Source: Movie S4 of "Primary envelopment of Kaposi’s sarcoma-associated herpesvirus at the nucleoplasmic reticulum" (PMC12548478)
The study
The authors use electron microscopy, immunostaining and live imaging of human iSLK cells carrying KSHV to study how newly made capsids relate to infoldings of the nuclear membrane, called nucleoplasmic reticulum (NR).

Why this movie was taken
It is a zoomed-in view of one region of the cell in Movie S3. The cells carry a dual-colour virus: capsid protein ORF65-mScarlet (red; puncta are read as capsids, diffuse signal as probable unassembled protein) and envelope protein gM-mNeon (green). Virus was reactivated with doxycycline and sodium butyrate; at 72 h the polar-lipid dye DiOC6 (green) was added to show membranes. The paper reads bright green circles as NR; gM is also green but described as far dimmer. (The methods name another dye, BDP 630/650.) Spinning-disk confocal, 100x oil, 6 z-slices about every 18 s. Single panel, printed clock, scale bar 300 nm. The first and last frames both read 0:00:36.273, so playback may not run simply forward.

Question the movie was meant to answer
Where are the red capsid signals relative to the green membranes, and does their position change over time?

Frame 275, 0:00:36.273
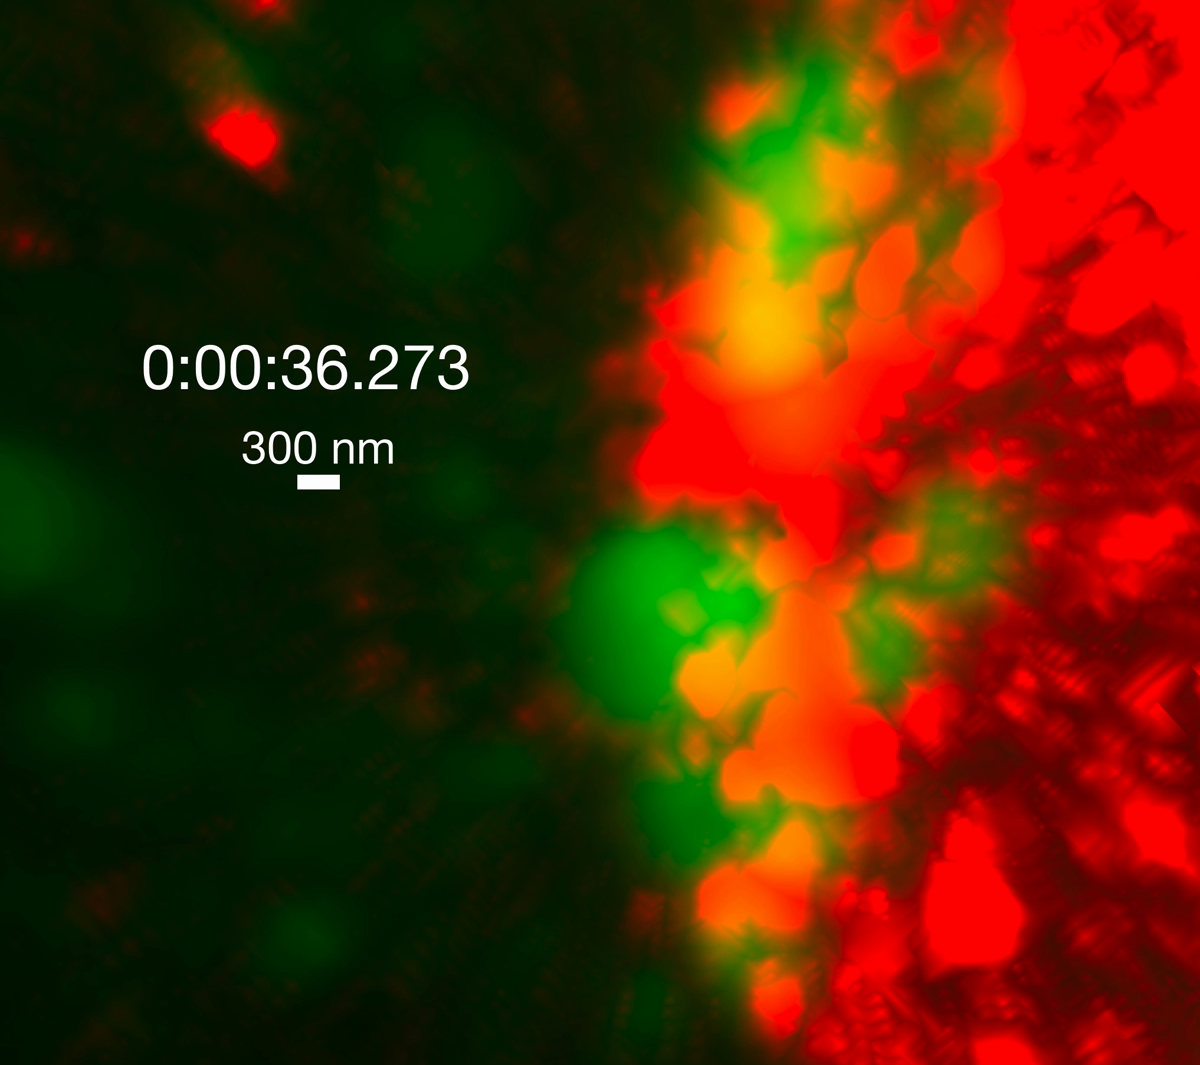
This iSLK cell, 72 h into KSHV reactivation, is making new virus, and its nuclear edge has moved since the preceding time point. Herpesvirus capsids assemble in the nucleus and, at roughly 125 nm, are too large for nuclear pores. They normally bud through the inner nuclear membrane, lose that first envelope at the outer membrane, and acquire their final one, carrying gM, in the cytoplasm. Infoldings of the nuclear envelope (NR) could bring that membrane deeper into the nucleus. ORF65 fills the nucleus and is sparse in the cytoplasm. DiOC6-stained membranes form rounded bodies along the border, the best separated about 1.3 to 1.5 µm across, with ORF65 patches abutting or overlapping them; fainter membrane lies inside the nucleus, as NR might.

Up to this frame the clock alternated between 18.136 and 36.273 s, so the playback compares two time points and goes back and forth between them. Over those 18 s the membrane bodies all shift the same way along the border, by roughly 0.35 to 0.95 µm, and two neighbouring ones come 0.3 to 0.6 µm closer. That fits the whole nucleus moving or tilting, not capsids travelling along membrane. ORF65 does rearrange at the separate body: a bright cluster about 0.7 by 0.9 µm over its nucleus-facing half gives way to a smaller cluster at its edge and a weak patch. Capsids may have moved off, or the body may have turned or changed depth. ORF65 stays beside these membranes at both times, which cannot show that the same capsids remained, or any budding. Saturated patches are probably capsid clusters or unassembled protein, an ORF65 focus in the cytoplasm could be exported virus, and dim gM shares DiOC6's channel.

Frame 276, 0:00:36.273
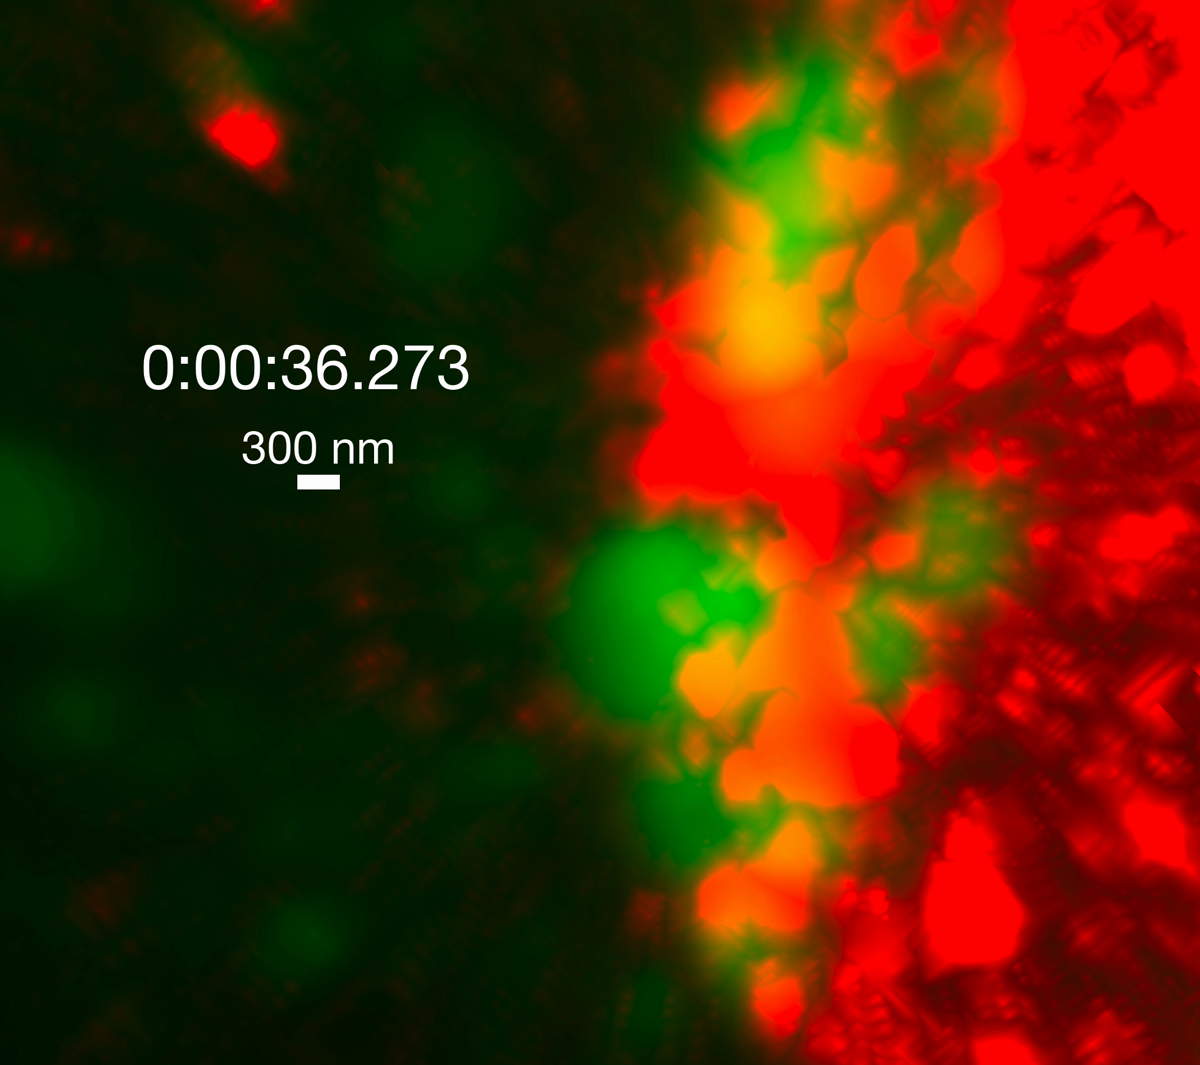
The cell shows no change here: every ORF65 patch and membrane body sits where it was, and the clock still reads 36.273 s. This is the same time point held on screen, so it cannot show that capsids are docked or that the membranes are stable.

The held view does show how the two relate on the ORF65-rich side. Two dimmer membrane patches, the larger roughly 0.8 µm across, lie past the border, and compact ORF65 patches press against their edges while weaker ORF65 signal overlaps them. That would fit capsids gathering at NR, but crowding alone, or membrane above or below the capsids, could give the same picture. The fine stripes among the deeper ORF65 signal are probably a processing effect, so I would not count them as capsids. The same pair of membrane patches, with ORF65 at their edges, was there at 18.136 s, so these membranes last at least 18 s, but nothing identifies the ORF65 beside them as the same capsids.

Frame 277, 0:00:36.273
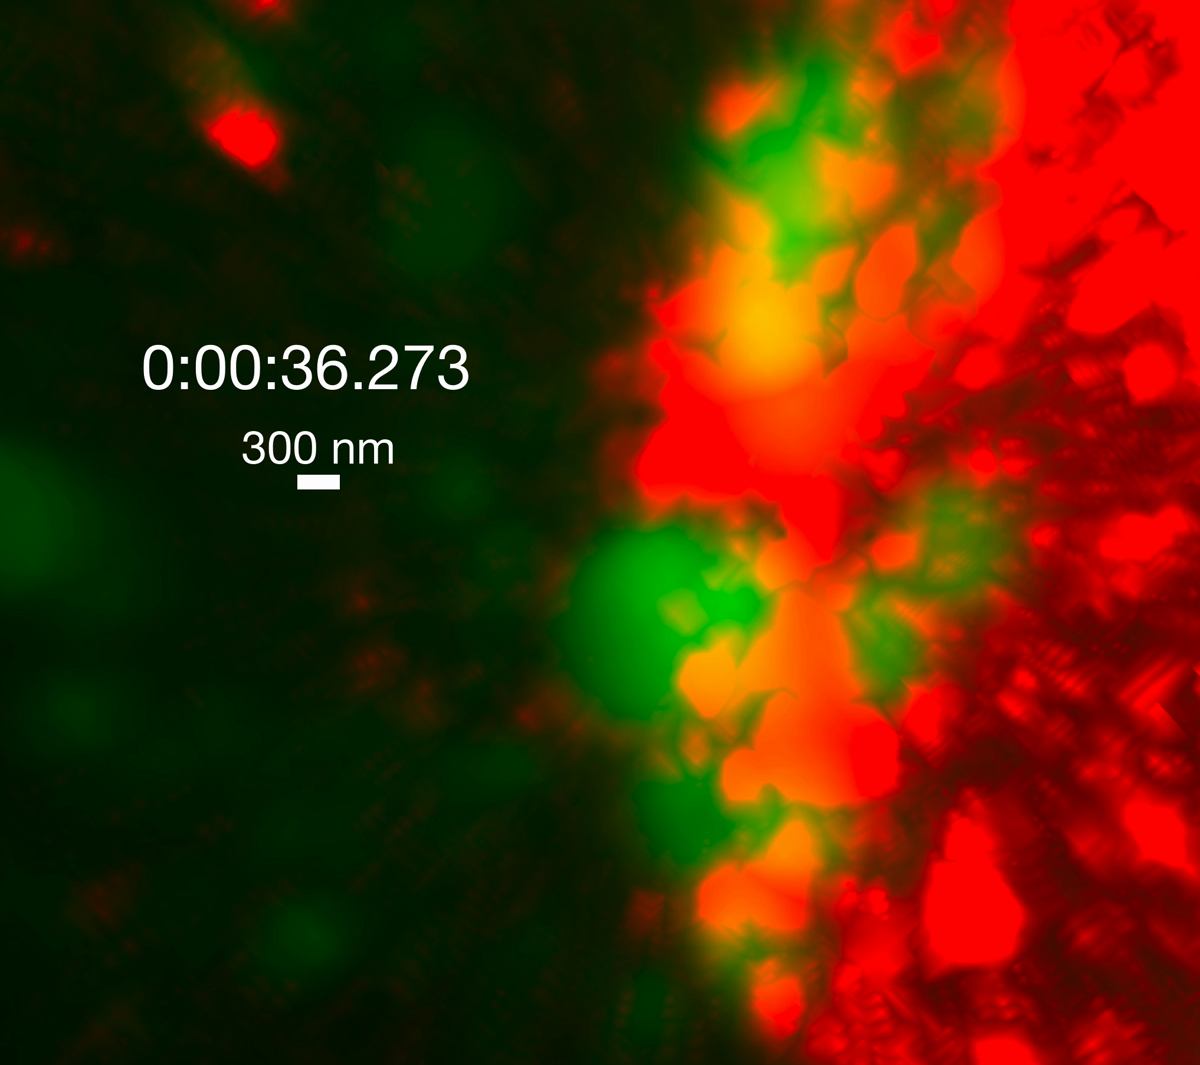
The infected cell has not changed: the clock still reads 36.273 s, and ORF65 and the membranes keep the same outlines and contacts, so this is still one held time point. It says nothing about whether capsids dwell at the membranes or how fast they move.

One ORF65 patch looks less tied to membrane. Deeper on the ORF65-rich side, a dense patch about 0.7 µm wide and 1 µm long has no bright DiOC6-stained membrane against it, unlike the patches along the border. Capsid protein may therefore also accumulate away from bright membrane, perhaps as capsids not yet at an exit site or as unassembled protein. In human cytomegalovirus nuclei most capsids lie free in the nucleoplasm and only about 2% in infoldings (PMC4664973), so such ORF65 would be expected. Thin or weakly stained NR could still be there, because where ORF65 is strong the display often drops the membrane signal below its cytoplasmic level.

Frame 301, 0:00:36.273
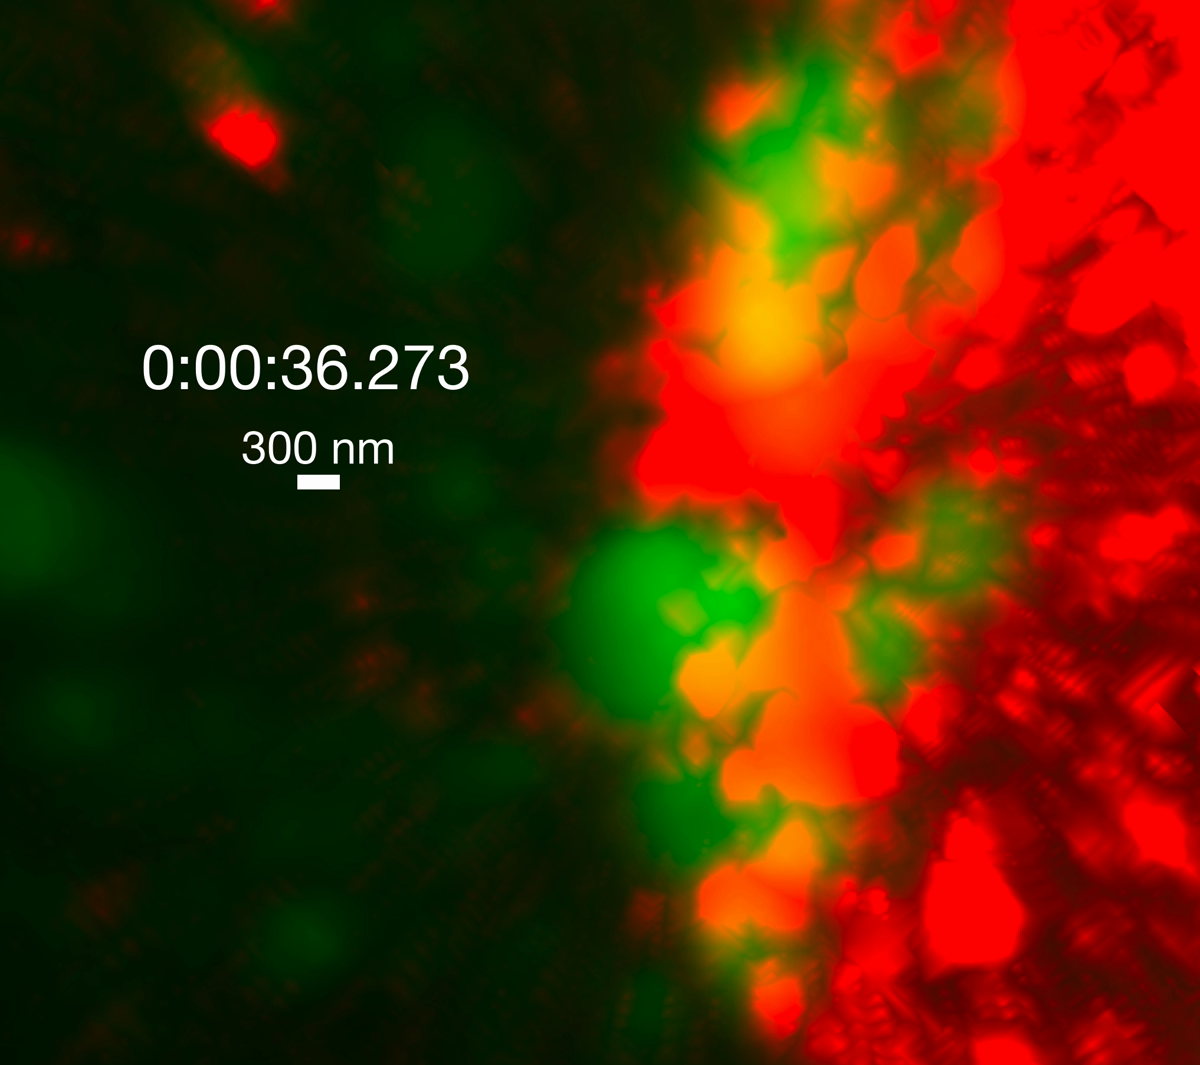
The cell shows no change: ORF65 and the membranes keep the same outlines and the clock still reads 36.273 s. This is the same time point, so it adds nothing about capsid movement or dwell time.

The contacts are uneven, though. The best-separated membrane body meets dense ORF65 on its nucleus-facing side and, within about 0.2 µm, along one flank where it faces the next body on the border. The side toward the cytoplasm has only weak ORF65 patches. Another rounded body farther along the border is overlapped by ORF65 across nearly its whole width. Capsids gathering at the nuclear face of one infolding and lying within or over another would fit, but so would a bulge at the nuclear edge seen at different depths. Fainter round signals in the cytoplasm have little ORF65 beside them; they could be gM-bearing vesicles, other stained organelles or out-of-focus membrane, so a round shape alone does not identify NR.

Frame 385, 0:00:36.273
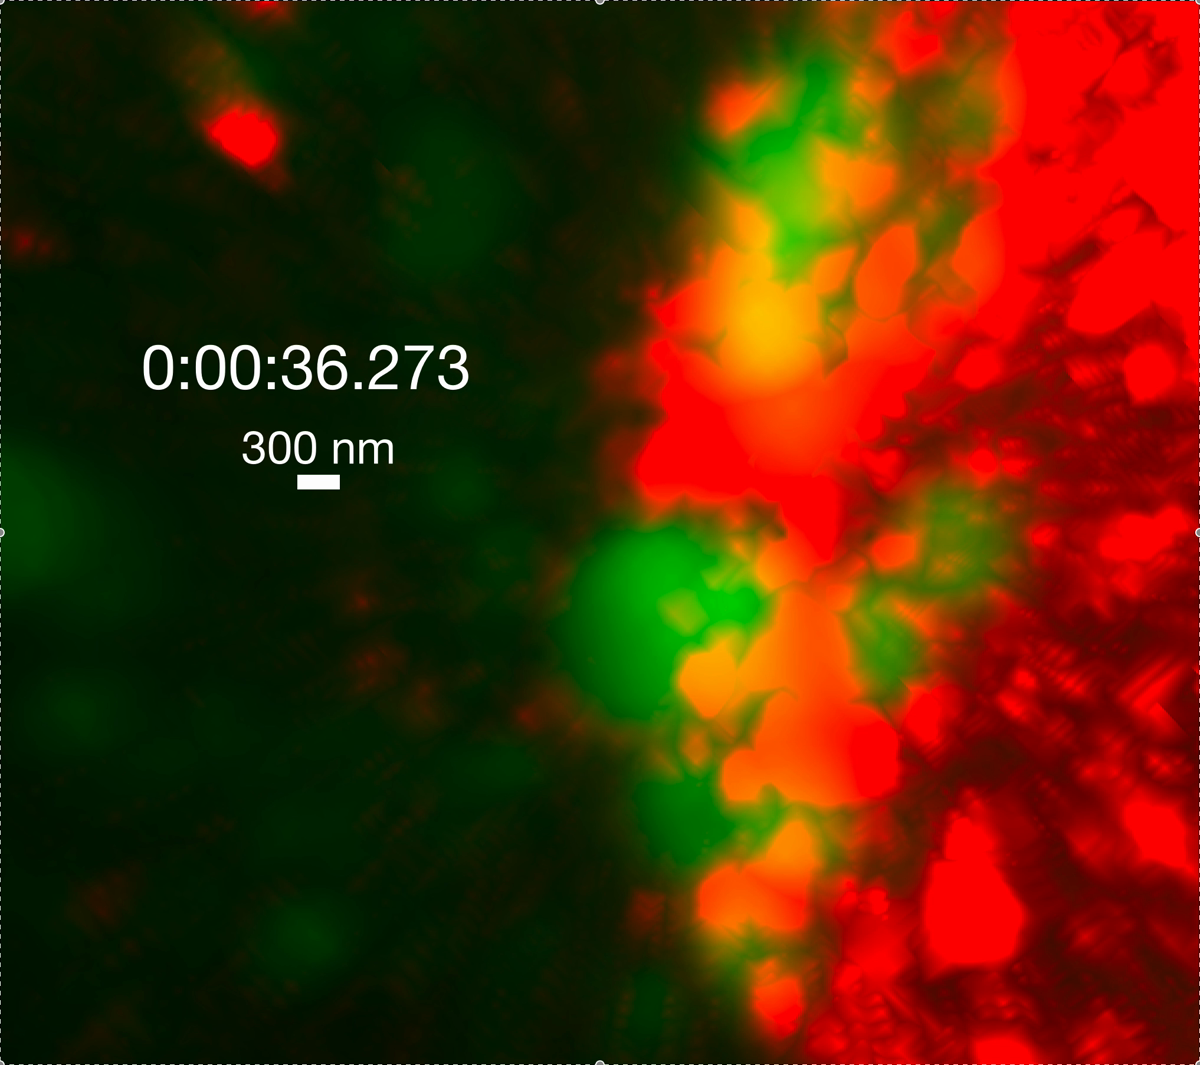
The infected cell shows no change: ORF65 and the membranes keep the same positions and contacts at 36.273 s. The only difference is a software selection outline around the picture, which suggests a playback pause, so the stillness is not evidence that capsids are docked.

Farther along the border, ORF65 and membrane are more finely mixed than at the large membrane body. Several ORF65 patches, roughly 0.3 to 0.7 µm long, lie side by side with narrow gaps between them, and some gaps carry DiOC6 signal. Branching NR threading between capsid clusters could give this pattern. However, the gaps approach the resolution limit, and their sharp edges may partly come from processing, so they do not show that membrane separates or encloses the clusters. ORF65 and membrane at different depths would look similar.

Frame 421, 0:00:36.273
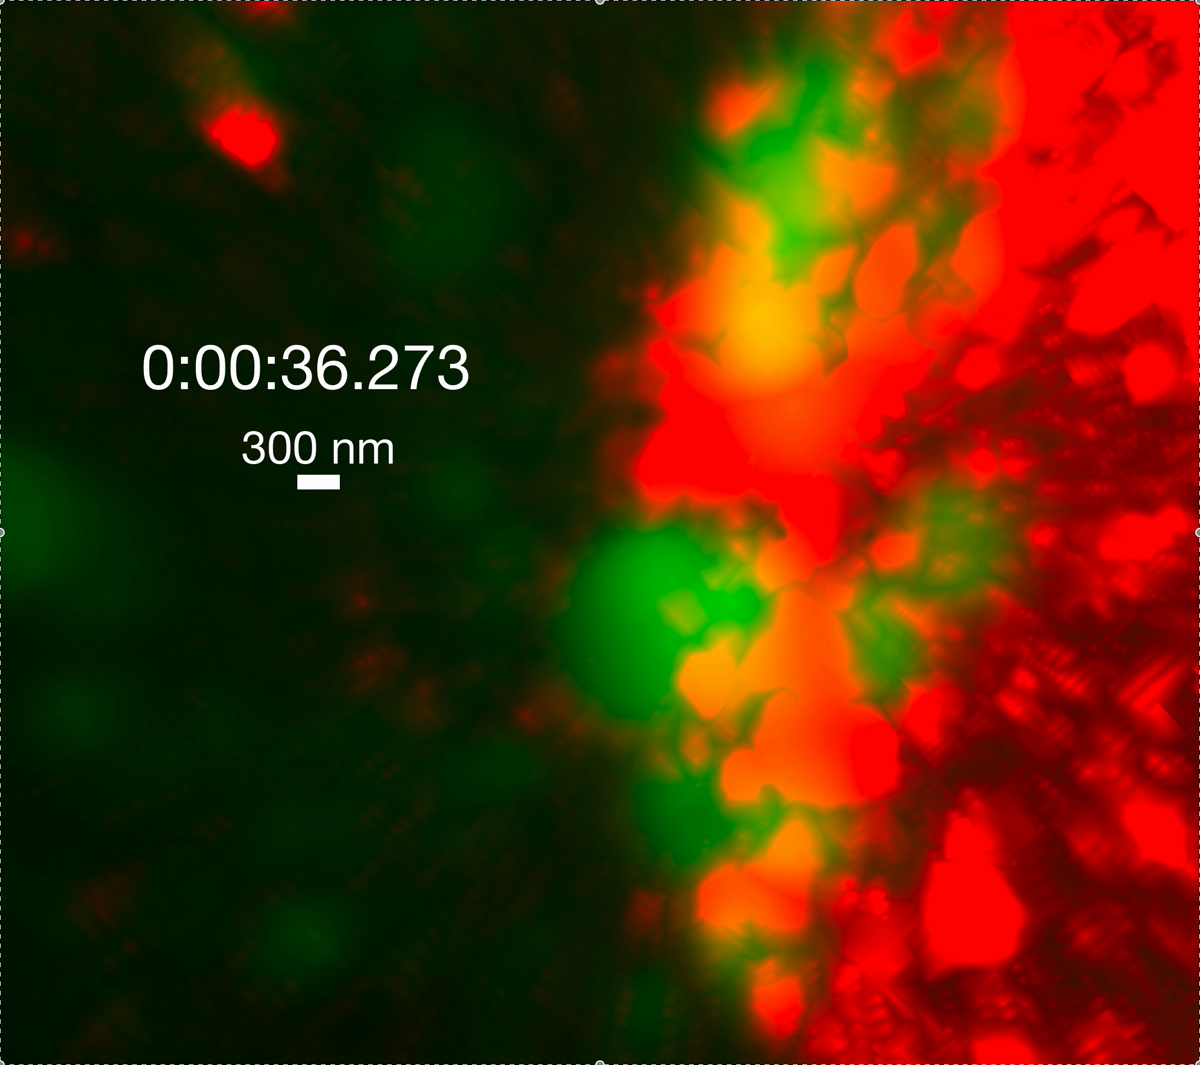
The infected cell shows no change: ORF65 and the membranes keep the same outlines and contacts, and the clock still reads 36.273 s. This remains one held time point, so it adds nothing about whether capsids stay at these membranes or move along them.

One detail refines the earlier account of the separate membrane body. A weak ORF65 patch, 300 to 400 nm across, overlaps its nucleus-facing half, separate from the brighter ORF65 cluster that overlaps its edge. Both lie on the half that the single larger cluster covered at 18.136 s, and may be what remains of it. A few capsids lying in a pocket of the infolding could look like this, but so could capsids above or below it, or diffuse ORF65. At roughly 125 nm per capsid, and with blur of at least 200 nm, the patch cannot be counted as one capsid or several, nor placed inside or outside the membrane.

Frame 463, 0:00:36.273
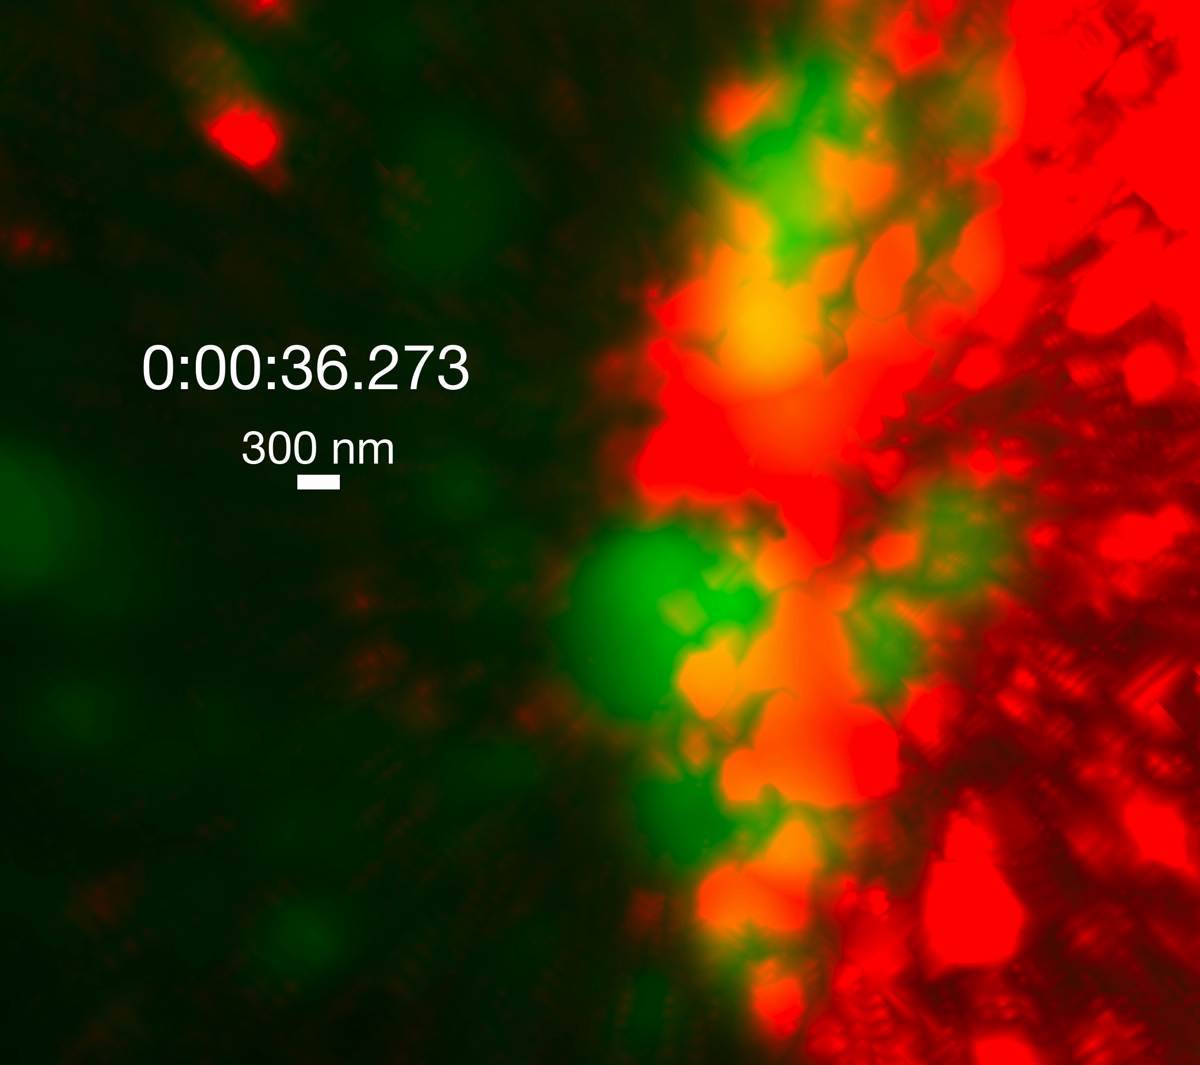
The infected cell shows no change: ORF65 and the membranes keep the same outlines and contacts at 36.273 s. Only the software outline has gone, so this is still the same held time point and says nothing about whether capsids stay at the membranes or leave them.

The ORF65 focus in the cytoplasm deserves a closer look. It is about 0.5 µm across, and saturation probably enlarges it, so it could be one bright particle or several. It is not alone: a second focus, cut off by the edge of the view, lies about 1 µm away. The first shows no clear gM or DiOC6 signal of its own, but a faint haze of mixed membrane and ORF65 signal lies within about 0.6 µm of it. Exported capsids near a membrane where they could gain their final, gM-bearing envelope would fit, as would cytoplasmic ORF65 aggregates beside an unrelated organelle. The display blanks the membrane signal inside such strong ORF65, so the focus cannot be called enveloped or naked.

